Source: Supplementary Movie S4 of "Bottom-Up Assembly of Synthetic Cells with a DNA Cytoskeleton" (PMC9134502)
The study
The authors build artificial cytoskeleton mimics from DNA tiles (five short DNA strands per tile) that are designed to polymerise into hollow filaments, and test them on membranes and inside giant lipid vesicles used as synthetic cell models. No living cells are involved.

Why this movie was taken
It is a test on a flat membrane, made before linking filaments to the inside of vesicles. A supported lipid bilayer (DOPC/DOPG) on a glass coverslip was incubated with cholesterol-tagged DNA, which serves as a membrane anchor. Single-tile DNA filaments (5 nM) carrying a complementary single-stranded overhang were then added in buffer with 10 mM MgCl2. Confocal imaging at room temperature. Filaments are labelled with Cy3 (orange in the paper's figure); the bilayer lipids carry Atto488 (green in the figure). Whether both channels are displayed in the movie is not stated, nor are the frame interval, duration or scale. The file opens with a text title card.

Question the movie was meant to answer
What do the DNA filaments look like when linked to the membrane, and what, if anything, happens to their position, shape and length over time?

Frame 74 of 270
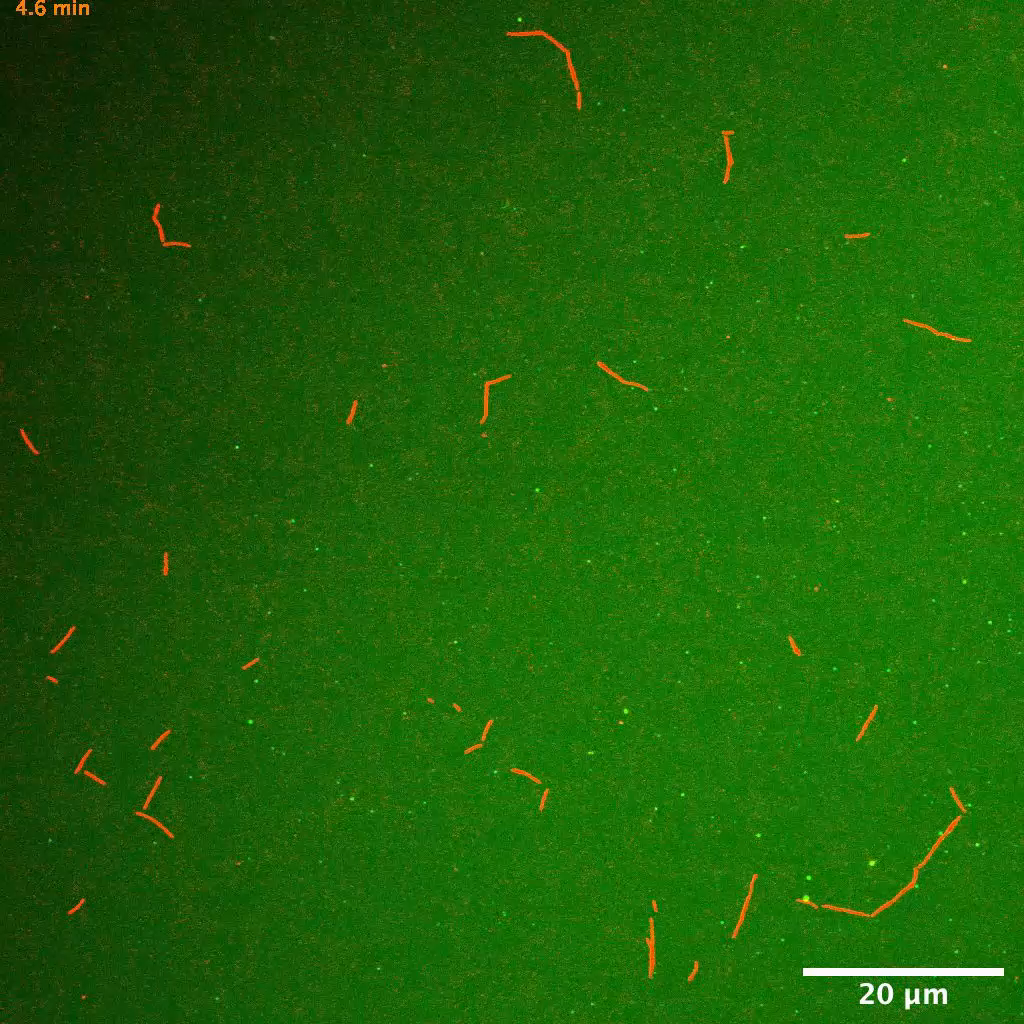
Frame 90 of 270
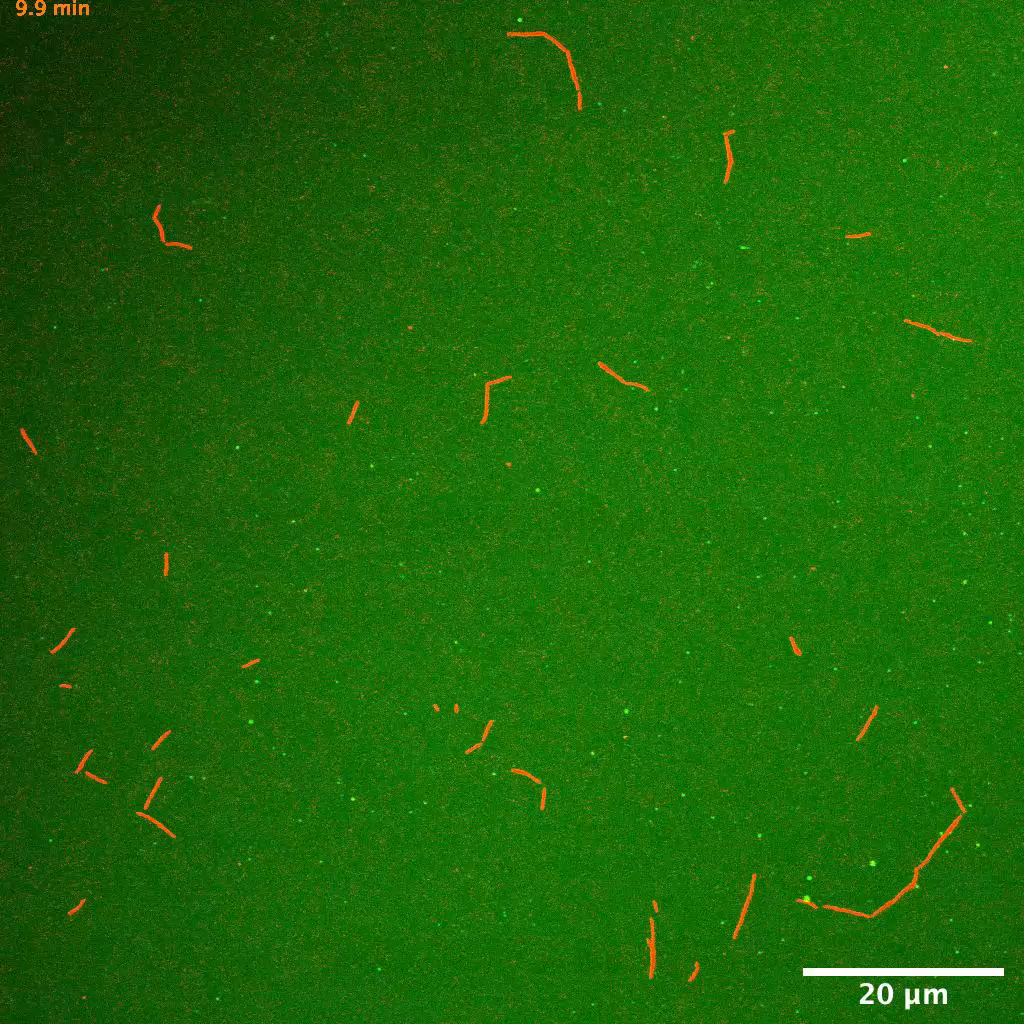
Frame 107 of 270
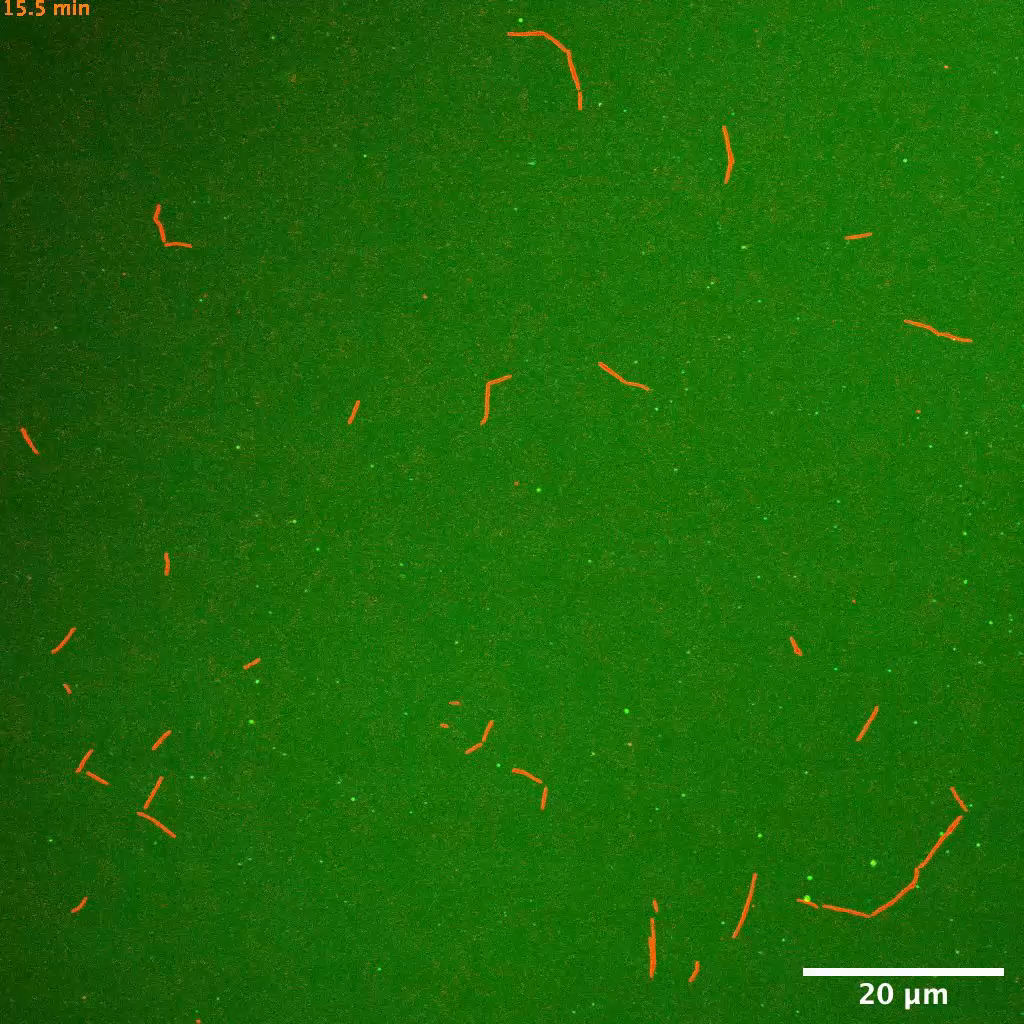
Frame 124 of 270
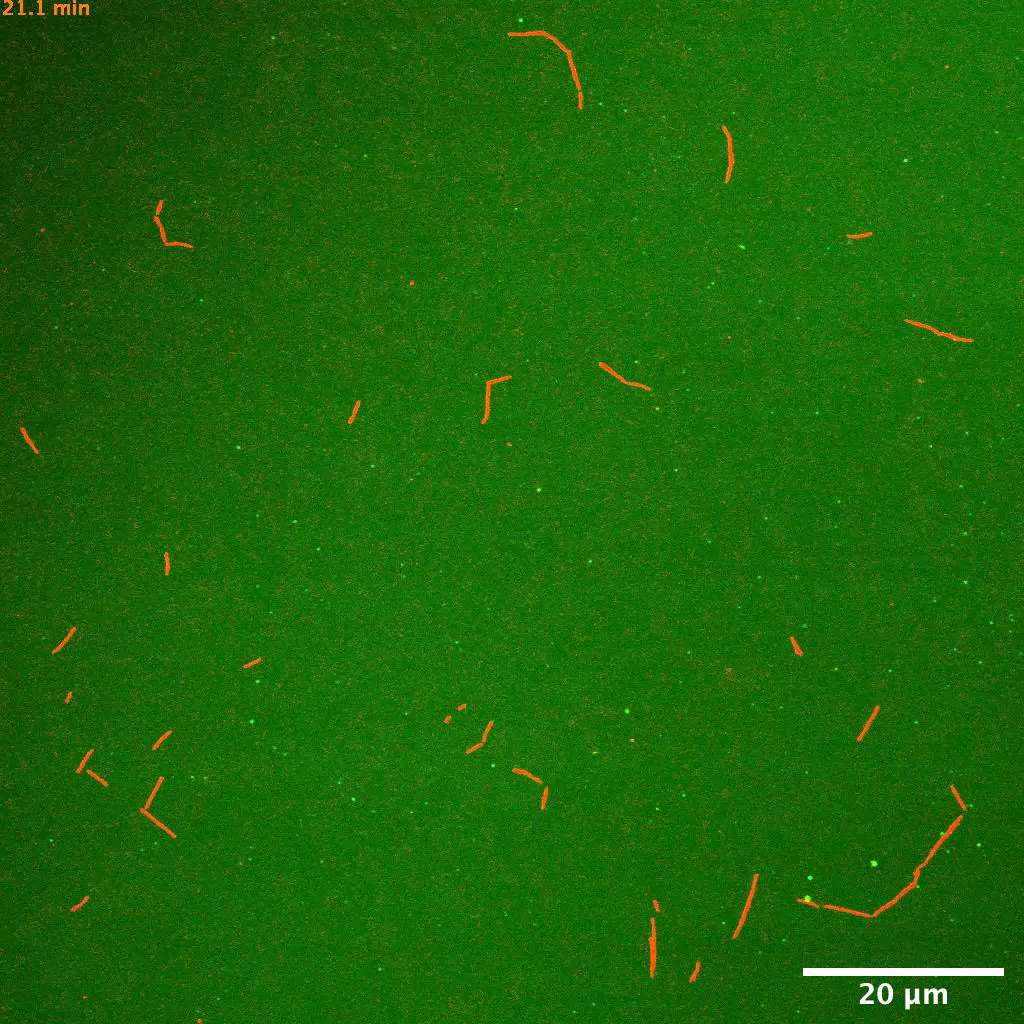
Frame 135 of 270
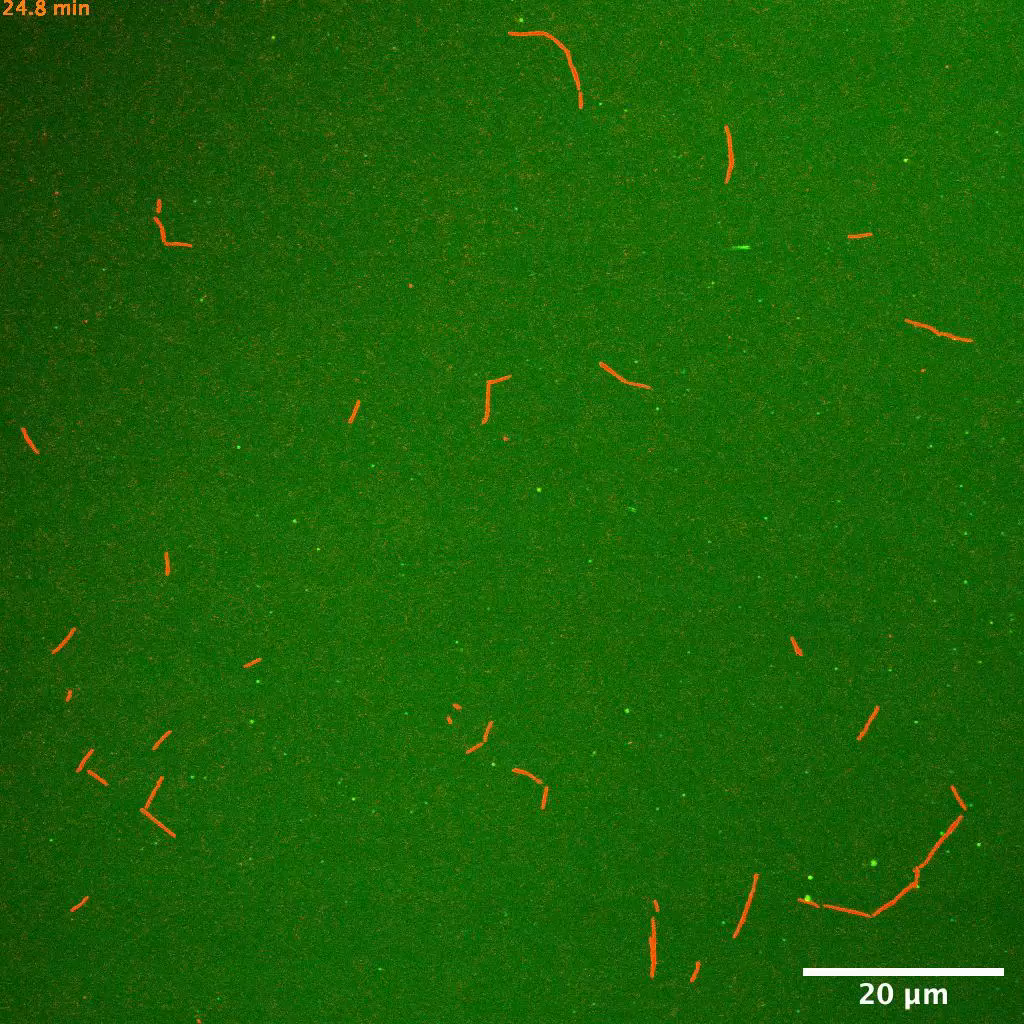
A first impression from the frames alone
A fragment lying crosswise on a filament tip lifts off, turns and docks end-on. Seen: a Cy3 segment lies across the tip like the bar of a T, then separates at about 12.2 min. It swings through most of a right angle and by about 14.2 min forms one smooth filament with the shaft, which hardly moves. The join lasts to the end and flexes without a gap. Inference: crosswise contact is weak or only a hinge, while aligned ends can pair several sticky ends. The long crosswise dwell of about 12 min suggests side or partial-end capture before full docking, a possible intermediate of tube annealing. This is a different route from the direct approach in the earlier joinings.

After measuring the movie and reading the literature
Loose DNA fragment turns and joins filament tip
In one event, a 1.1 µm piece of DNA filament hovers crosswise near the tip of a longer one for at least 12 minutes, moves slightly away, turns into line and joins end to end, a join-and-break behaviour the source paper already reports, and the crosswise stage shows no clear sign of being a bound intermediate.

What cannot be tested comes first: this is one event sampled every 20 s, no control changes the sticky ends, and the paper has no second flat-bilayer movie. Mechanism is therefore inference.

The event itself is real. A short DNA-filament piece, 1.1 µm long, lies across the tip of a bent filament for 37 frames (at least 12 min, as it is there from the start). It is clearly apart in five frames, turns into line in about 80 s, and then forms one gap-free filament for 32 of 32 remaining frames. The shaft barely moves, length is conserved and the joint bends by 1-27° without opening. Frames run continuously.

The reading as 'crosswise capture, then docking' is not supported. Blur and bright display close small spaces. With the shaft at its free length, the bar sits 0.31±0.04 µm from the tip, and a control made by moving real pixels of the bar towards the shaft recovers such gaps. A touching bar fits worse in 37 of 37 frames, but in 7 of them the difference is as small as the control gives for gaps up to about 1.5 px. Contact is disfavoured, not excluded. Other signs against a fixed bond are the shifting nearest point on the bar, notches in 5 of 37 frames, and about two minutes apart before joining.

Evidence against simple free diffusion is just as plain: the bar's spread levels off at 0.05-0.07 µm² while three freer fragments go further, and its gap is steady. Something confines it. No lipid hole or bright spot is found beside it, though the membrane directly underneath was not measurable. A link too dim to see remains possible. One other fragment also stays near a tip, and never joins.

It is not shown to be a different route. At the left edge, a second fragment lines up, looks merged for one frame (63), swings off for four, and is joined in 68 of 68 frames from frame 68. The paper prints that site in Fig. 3b, reports growth and breakage, and captions the movie 'break and reform by diffusion'. Nanotube joining and scission are known elsewhere (PMC5645730). What is left as new is the description of one crosswise wait. Verdict: observation confirmed, mechanism unsupported, an ordinary case of a reported behaviour.

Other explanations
(1) Crosswise capture by weak side or partial-end binding, then docking: about 10%. For: restrained dwell of at least 12 min; contact not excluded in 7/37 frames. Against: gap fit, moving nearest point, 5/37 frames with a notch, and about 2 min clearly apart before docking.
(2) A flexible link too dim to see throughout: about 15%. For: local confinement even when apart and steady gap. Against: gap brightness falls to 53-82 in the five split frames and no link is visible. Not excluded; needs a more sensitive image.
(3) Only apparent joining of abutting ends: about 4%. Against: 32/32 gap-free frames through 1-27° bends, length conserved.
(4) Display, drift or splice artefact: about 1%.

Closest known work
Nearest: PMC9134502 (source, opened). Same: this movie; breaking and reforming; a neighbouring turn-and-join in Fig. 3b. Left as new: only the description of one hovering, crosswise stage (angle, gap, minimum dwell).
PMC5645730 (opened in passages): end-to-end joining, side-to-side joining and scission of tile nanotubes under crowding. Differs: no membrane, no orientation before joining in the passages read.
PMC12120994 (opened in passages): proposes end-joining of DNA nanotubes and that irregular edges reduce its success; cites Ekani-Nkodo 2004 (not opened).
PMC9268156 (opened in passages): review; origami on bilayers associates, dissociates and rearranges. Differs: nanometre blocks seen by AFM.
PMC8196065 (opened in passages): nanotubes in droplets; joining mentioned only.
PMC4560778 (abstract) and PMC4999061 (abstract; microtubule annealing): not opened.

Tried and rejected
- Capsule model with free tip and bar: the two traded off; replaced by a blurred-rod model.
- Constrained-gap fits with the shaft tip fixed rejected zero gap strongly (cost 1.4-2.3 times the best, 13 frames), but this overstates the case because the shaft could have been longer; the fairer comparison gives only 1.02-1.27.
- A longer comparison gave no output and was rerun smaller.
- Real frames leave residuals of about 15-22 grey levels, so I added the real-pixel control. That control still assumes the shaft keeps its free length.
- Green-channel defect search: bright spots elsewhere, none at the bar, but pixels under filaments were masked.
- Tracking of one extra fragment failed and is not used.
- Not run, because the data do not exist: sub-second imaging, two-colour ends, sticky-end removal.

